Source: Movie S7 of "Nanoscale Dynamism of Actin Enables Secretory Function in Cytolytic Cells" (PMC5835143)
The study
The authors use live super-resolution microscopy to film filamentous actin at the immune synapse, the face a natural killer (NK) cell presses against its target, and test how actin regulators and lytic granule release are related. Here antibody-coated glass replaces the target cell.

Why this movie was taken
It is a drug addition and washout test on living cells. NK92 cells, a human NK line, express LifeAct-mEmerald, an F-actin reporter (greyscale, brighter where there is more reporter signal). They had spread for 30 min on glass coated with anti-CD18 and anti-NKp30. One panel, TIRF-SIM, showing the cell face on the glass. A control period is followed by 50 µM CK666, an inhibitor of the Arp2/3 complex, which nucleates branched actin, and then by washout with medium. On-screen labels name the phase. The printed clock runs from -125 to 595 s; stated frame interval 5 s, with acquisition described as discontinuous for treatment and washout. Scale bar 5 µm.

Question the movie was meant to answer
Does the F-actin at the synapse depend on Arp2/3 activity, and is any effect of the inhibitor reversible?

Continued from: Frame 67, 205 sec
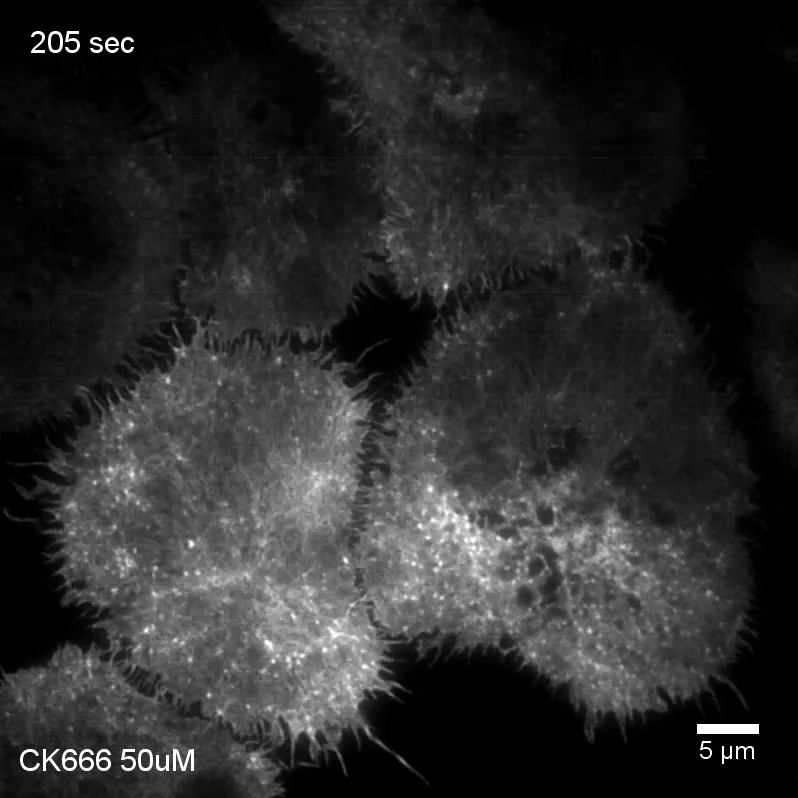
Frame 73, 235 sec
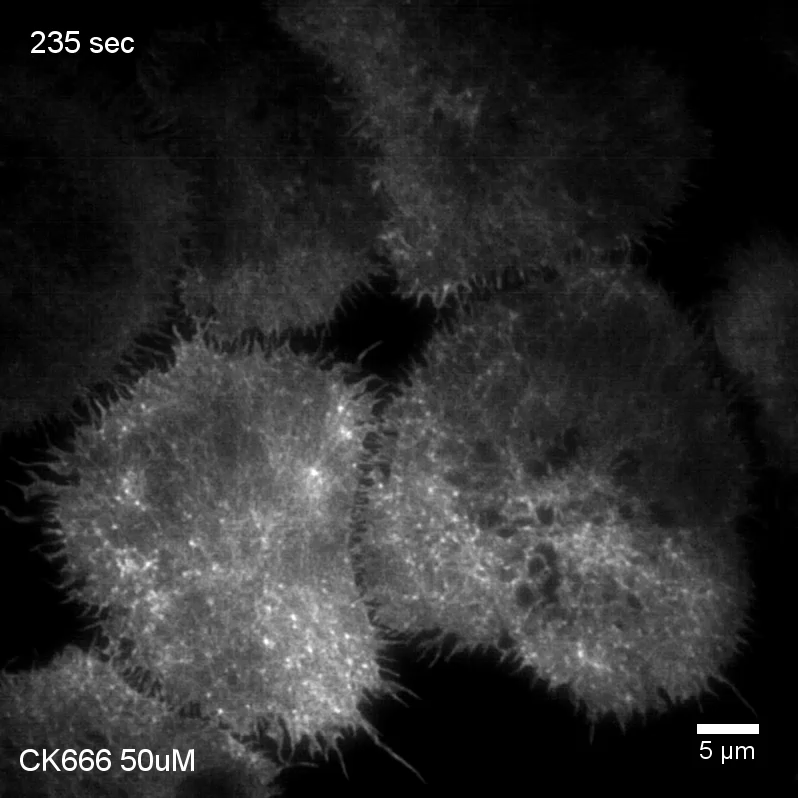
F-actin in the brightest cell is now gathering onto a few focal points on one flank and into one lobe. The flank patch narrows from diffuse mesh at 205 s to a compact bright spot with fine fibres fanning from it by 225–235 s, and more bright foci appear nearer the upper corner from about 230 s. This aster-like arrangement could come from formins elongating filaments out of a shared nucleation site, or from myosin drawing filaments inward; the movie cannot separate these. It need not be a drug effect, since another untreated NK92 cell in the same study also has foci where fibres meet. The narrow band across the cell disperses by about 225 s. The lower-right lobe still gains F-actin: foci pile up along its outer flank at 210–220 s, then spread through mesh that reaches its brightest level in the drug so far. Coarse clusters of foci also appear along the left flank, so focus assembly is not fully blocked.

In the neighbour, the focus cluster beside the openings fades progressively, while strands and foci reappear in the upper-left interior, blurring its two-territory split. The openings persist. The cell beyond its right flank brightens and its contact edge returns by roughly 3 µm after its earlier withdrawal, so spreading, or closer membrane apposition, can still occur under CK666.

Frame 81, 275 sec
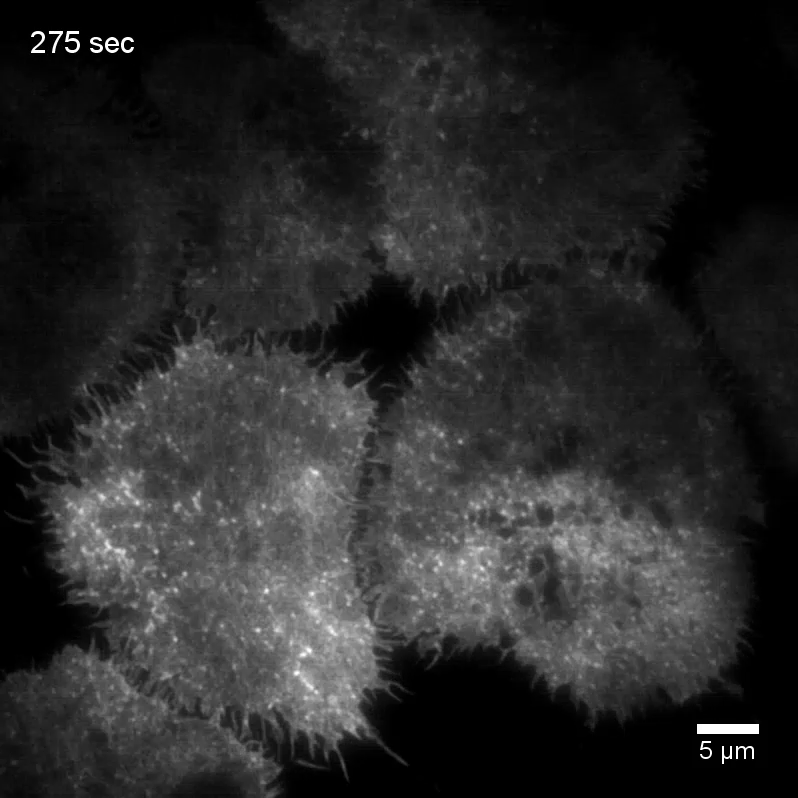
The synapse loses much of its fibrous F-actin as the CK666 label disappears between 270 and 275 s, so this is probably the start of washout. Acquisition was discontinuous, so one 5 s clock step may hide a longer change.

Until 270 s, still in drug, the brightest cell's aster persists, fades near 260 s and recovers, while fine fibres spread through its centre. By 275 s that fibrous zone has largely gone and the lower centre is about a fifth dimmer. Foci now stand out on the upper face, and the left-flank clusters already present in drug have become denser. The balance also tips from fibres toward spots in the neighbour's upper half. Foci are not yet clearly more numerous than late in the drug, so the first visible step is loss of fibres. Arp2/3 regaining activity may be drawing actin away from formins, though medium exchange or a slight focus shift could also hide fibres.

Recovery is at most beginning: the neighbour's two territories remain, and its lower openings look more merged in this softer frame.

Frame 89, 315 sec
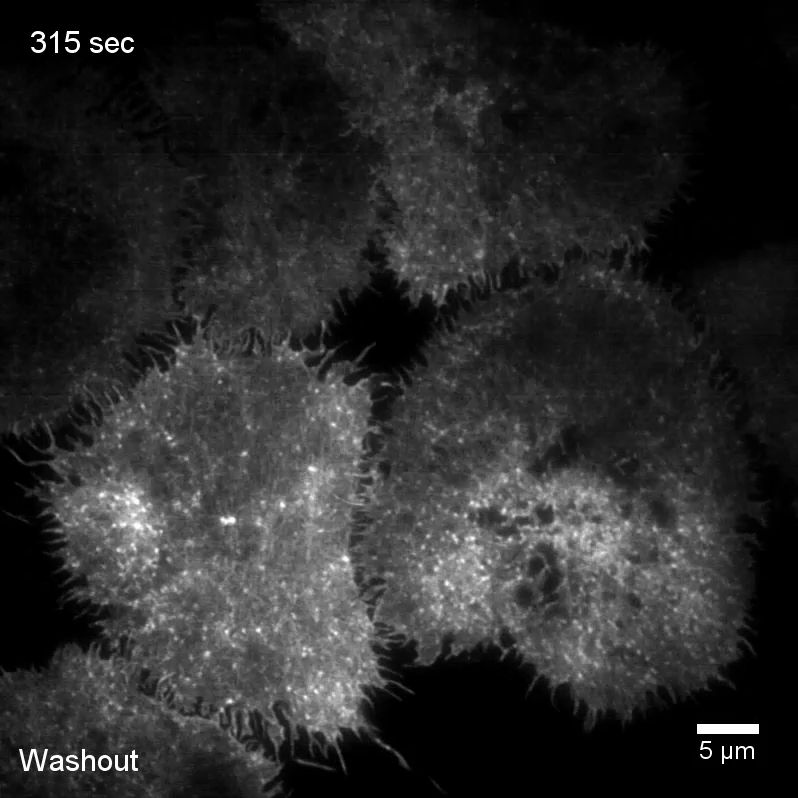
Washout is now labelled (from 280 s), and the NK cells rebuild F-actin foci, consistent with Arp2/3 regaining activity. In the brightest cell foci become nearly twice as dense by 290–300 s as late in the drug, and they rise in the cell above and in both halves of the neighbour too; a simultaneous rise in several cells favours washout over local cycling. The brightest cell's loose left-flank cluster condenses by 300 s into a compact, focus-rich patch that persists. The lower lobe's short fibres and chained foci break up after about 290 s, leaving more evenly scattered foci. Branched nucleation is probably being re-established at many small sites.

Recovery is not a complete switch. The old aster's bright focal point lasts to about 310 s and fine fibres remain around it, so unbranched assembly probably continues. Near the cell centre, paired foci persist and brighten by 310–315 s, suggesting a longer-lived assembly or bundling site.

The neighbour's upper half stays dim but gains scattered foci, while more gather left of its persistent openings. Edges remain spiky without broad lamellipodial growth, so full recovery of edge protrusion is not evident.

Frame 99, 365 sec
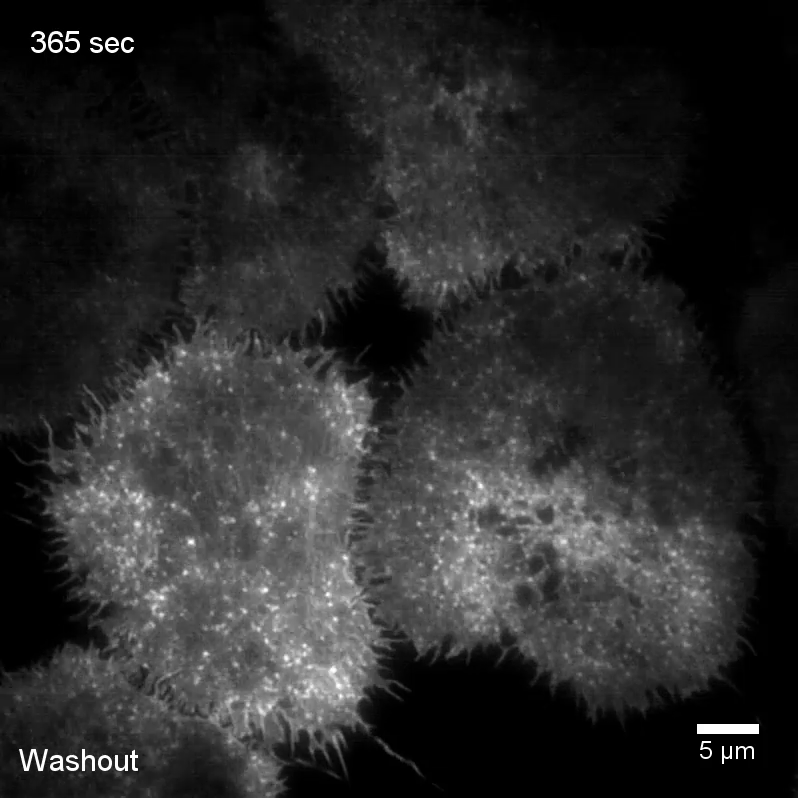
The NK cells now rebuild foci across broader areas of the contact face, consistent with Arp2/3 activity continuing after washout. In the brightest cell, the compact left-flank patch loosens after about 330 s and its foci spread over a wider area. Meanwhile the lower half, a finer mesh at 315 s, brightens and gains larger, more discrete foci and small clusters from about 340 s. Many small nucleation sites are probably being re-established, with some clustering or merging. Fine fibres remain in the upper interior, so unbranched assembly persists alongside them.

The central paired foci weaken after 340 s and are hard to recognise by 365 s, so that site was longer-lived than most but not stable. Foci also gather along the flank facing the neighbour by 340–355 s, then thin, showing that zones still cycle.

The neighbour's foci-rich mesh strengthens beside the openings and toward its lower right. Its upper half stays dimmer, yet foci there are now at least as dense as before the drug, so the inhibitor's effect has reversed even where the mesh is thin. The cell beyond its right flank withdraws its contact edge again by about 3 µm, so this movement, seen before and during drug, is not tied to inhibition. Other edges stay spiky, without clear renewed spreading.

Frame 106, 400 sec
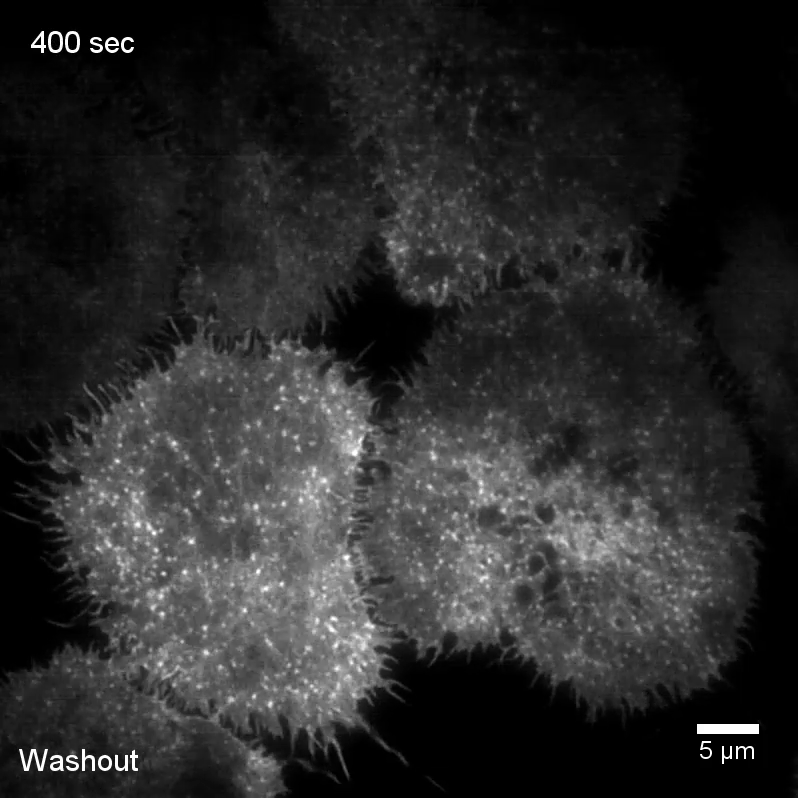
The NK cells now maintain foci across most of the contact face while zones of assembly travel again, as in the control period. In the brightest cell, the cluster on the flank facing the neighbour tightens to about 390 s and loosens within roughly 10 s, as foci begin to build at the corner above it along the same flank. The lower-right accumulation also loosens after 375 s, leaving discrete foci spread evenly over the lower half and upper face, with fewer distinct fibres. This fits many short-lived Arp2/3 nucleation sites competing for actin, although clusters cycled in drug too.

In the neighbour, foci-rich mesh spreads several micrometres outward from the openings into the previously sparse left lobe, while its right side becomes less dense. The boundary between its two territories is therefore mobile, and foci keep increasing in the upper half although its mesh remains thin. The openings hold their places through this spread. The cell beyond the right flank brings its edge forward again by about 3 µm. The cell above disperses its interior cluster and gathers foci around a small sparse patch near its lower tip. Most margins remain spiky.

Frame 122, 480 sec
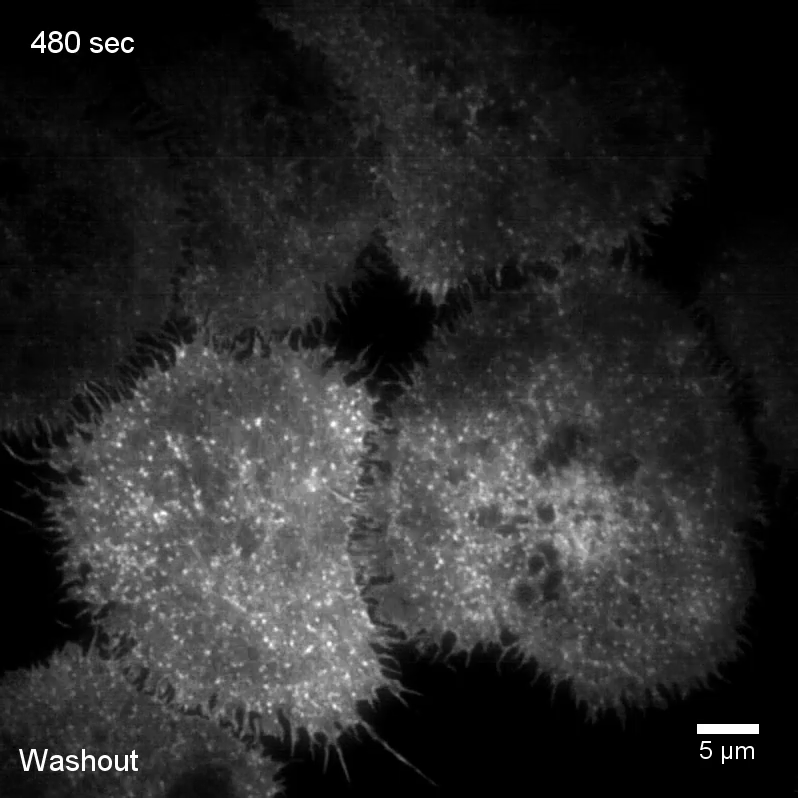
The NK cells keep a focus-rich cortex through this stretch of washout, so the recovery is sustained and not a brief rebound, consistent with lasting Arp2/3 activity. In the brightest cell, foci build up at the upper corner facing the neighbour to about 420 s and also cluster along the lower-right margin around 415 s, then spread out by about 455 s. The left-flank cluster lasts to about 465 s, then loosens, leaving discrete foci over most of the face. A few thin fibres still cross the lower half, so unbranched filaments coexist with the foci.

In the neighbour, F-actin tightens around the openings as the lower-right mesh thins, while foci extend into the sparse zone above them. Even the far upper part, still dim, now carries several times more distinct foci than in drug and more than before it. Recovery there has overshot the starting state, perhaps because nucleation has shifted toward this region. The openings again hold their places.

Edges move unevenly: a short curved bundle and bridging spikes mark the brightest cell's flank, which barely moves. The cell above loses its tip cluster and narrows there, while its far right margin advances about 2 µm; such advances also occurred before and during drug.

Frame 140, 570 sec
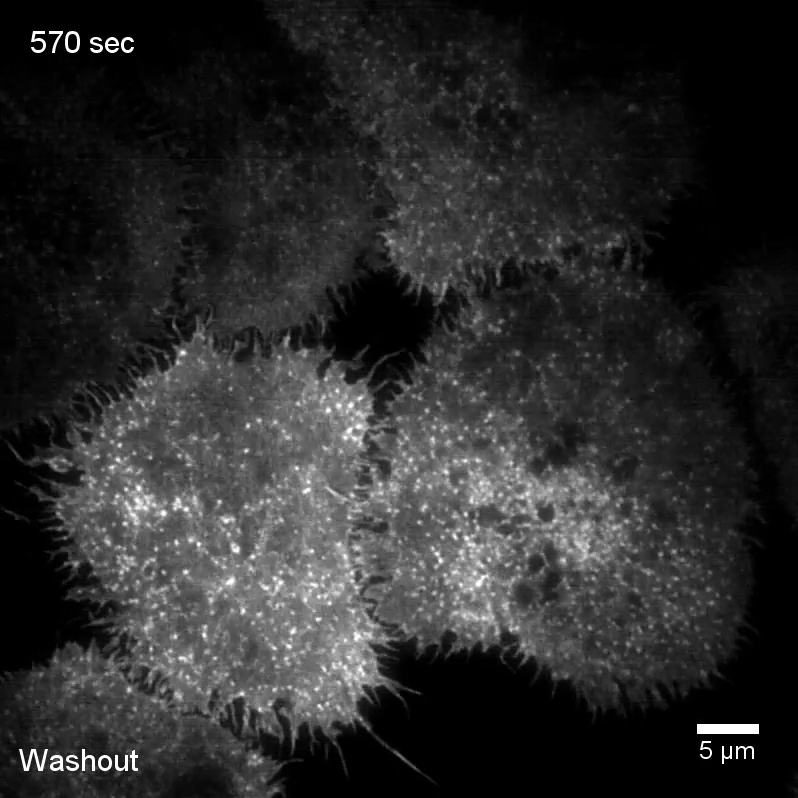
The NK cells keep their foci through late washout while the zones rich in them keep moving, so recovered Arp2/3 activity probably supports a travelling assembly cycle like the control one. In the brightest cell, foci cluster near the flank facing the neighbour at about 495 s, then are densest across the lower centre by 510–525 s, and spread out by 540 s, with foci in the lower lobe roughly doubling in density by about 555 s. Meanwhile the left-flank cluster, loosened at 480 s, condenses again and persists. Foci also build up at the corner facing the neighbour from about 540 s. Local nucleation alternating with clearance fits these successive accumulations.

A short, curved bundle at that flank outlasts these changes, consistent with slower turnover of bundled filaments. In the neighbour, dense foci remain around openings that stay in place, although F-actin encroaches on the upper ones, and foci in its upper half remain denser than before the drug. The cell above regains foci in its lower lobe, but its far right margin dims and draws back. The cell beyond the neighbour's right flank withdraws its edge to about 545 s and is returning by 570 s, about three minutes after its previous withdrawal.

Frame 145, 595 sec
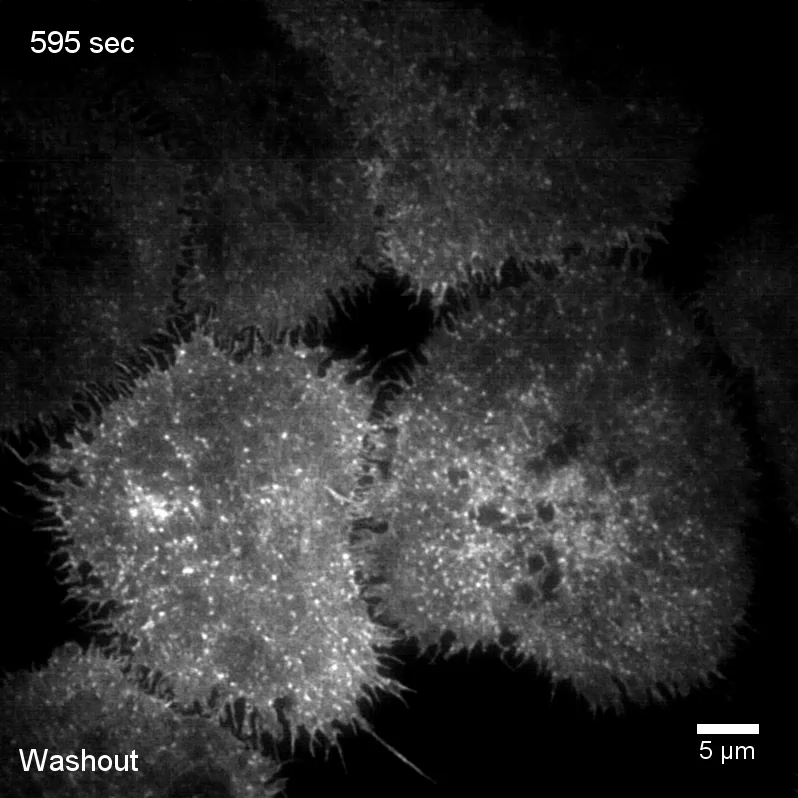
The NK cells end the washout with their foci restored and still turning over, so the loss at the start of CK666 treatment was largely reversible. In the brightest cell, the left-flank cluster condenses into a compact, dense patch by 585–590 s and begins to loosen by 595 s, while foci at the corner facing the neighbour thin out by about 580 s. Foci also become sparser across the centre, exposing fine mesh toward the neighbour. Local nucleation and clearance thus continue, with clusters lasting tens of seconds. The curved bundle and edge spikes persist, as do the neighbour's openings amid dense foci.

Across the movie, foci density depends most clearly on Arp2/3 activity: it falls by half or more at 0 s in most of the field and returns to control density or above in washout, but as coarser, more separate foci in the brightest cell and in excess in the neighbour's upper half. Footprints, spikes, openings and zone shifts survived the drug, as did the roughly three-minute advance and withdrawal of the cell beyond the neighbour, probably through unbranched filaments, adhesion and residual Arp2/3. Because acquisition was discontinuous and no vehicle exchange is shown, the kinetics of loss and recovery, and any effect of medium exchange itself, remain unresolved.

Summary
NK92 cells spread on activating antibodies keep a thin, constantly rebuilt F-actin cortex against the glass. From -125 to -5 s, submicron foci appeared and faded over a fine mesh, while actin-rich zones shifted across each cell, some reversing within about 25 s. By 0 s, with CK666 present, foci density had fallen by half or more in the brightest cell, the cell above and the large neighbour's upper half, leaving a fibrous network, probably because unbranched filaments, likely formin-built, outlasted branched ones. The neighbour's lower half instead kept its foci and brightened. In drug, bands, an aster-like patch and gaps still formed and dispersed, F-actin accumulated in the brightest cell's lower-right lobe, and edges both advanced and withdrew. Fibres had thinned by 275 s, as the drug label disappeared; foci rose clearly by 290–300 s, reached control density by about 365–400 s and stayed abundant to 595 s. Footprints and edge spikes largely persisted, so adhesion and bundled filaments tolerated the treatment.

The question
The movie answers partly. Outside the neighbour's lower half, F-actin foci depend on Arp2/3 activity and the effect is reversible: dense foci at -5 s, a fibrous, focus-poor network at 25 s, and abundant discrete foci again at 400 and 595 s. T and B cells lose synaptic foci in CK666 in the same way (PMC4355629, PMC6917489). Total synaptic F-actin depends on Arp2/3 much less: the brightest cell's mean signal fell only about a tenth at 0 s and recovered in drug. The neighbour weakens a general claim, since its lower half stays rich in foci at 25 and 165 s; CK666 spares ARPC1B-containing Arp2/3, common in immune cells (PMC11316031), so inhibition was probably incomplete. Discontinuous acquisition hides the kinetics, and without a vehicle or inactive-analogue control, medium exchange or off-target effects remain possible.

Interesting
1. The cell beyond the neighbour's right flank advances and withdraws its contact edge by several micrometres about every 180 s, before, during and after CK666, with withdrawals near 0, 165, 370 and 545 s. Actin-rich zones elsewhere also keep forming in drug, without a clear period. An upstream oscillator, such as Rho-family GTPase signalling, may drive several assembly pathways; in mast cells formin waves persist in CK666 (PMC11378572). Residual Arp2/3 or periodic lifting from the glass could also explain it. I am fairly sure of the cycle, unsure of its driver. Combine GTPase sensors and a membrane marker with CK666 dose steps and formin inhibition.

2. The neighbour's upper half ends washout with more than twice the foci density it had before the drug, and the brightest cell's foci return coarser and more separate. Released Arp2/3, a shift of nucleation-promoting factors, or slow maturation unrelated to the drug could do this. I am confident of the rise, unsure of its cause. Compare with a vehicle exchange, and image Arp2/3 and WASP with a membrane marker across many cells.

3. The neighbour's central openings persist from -125 to 595 s, though some lower ones joined in drug and F-actin later encroached on others. Organelles or granules may hold the cortex open, or the membrane may be lifted from the glass. Persistence is certain, cause unknown. Image F-actin with membrane, granule and degranulation markers.

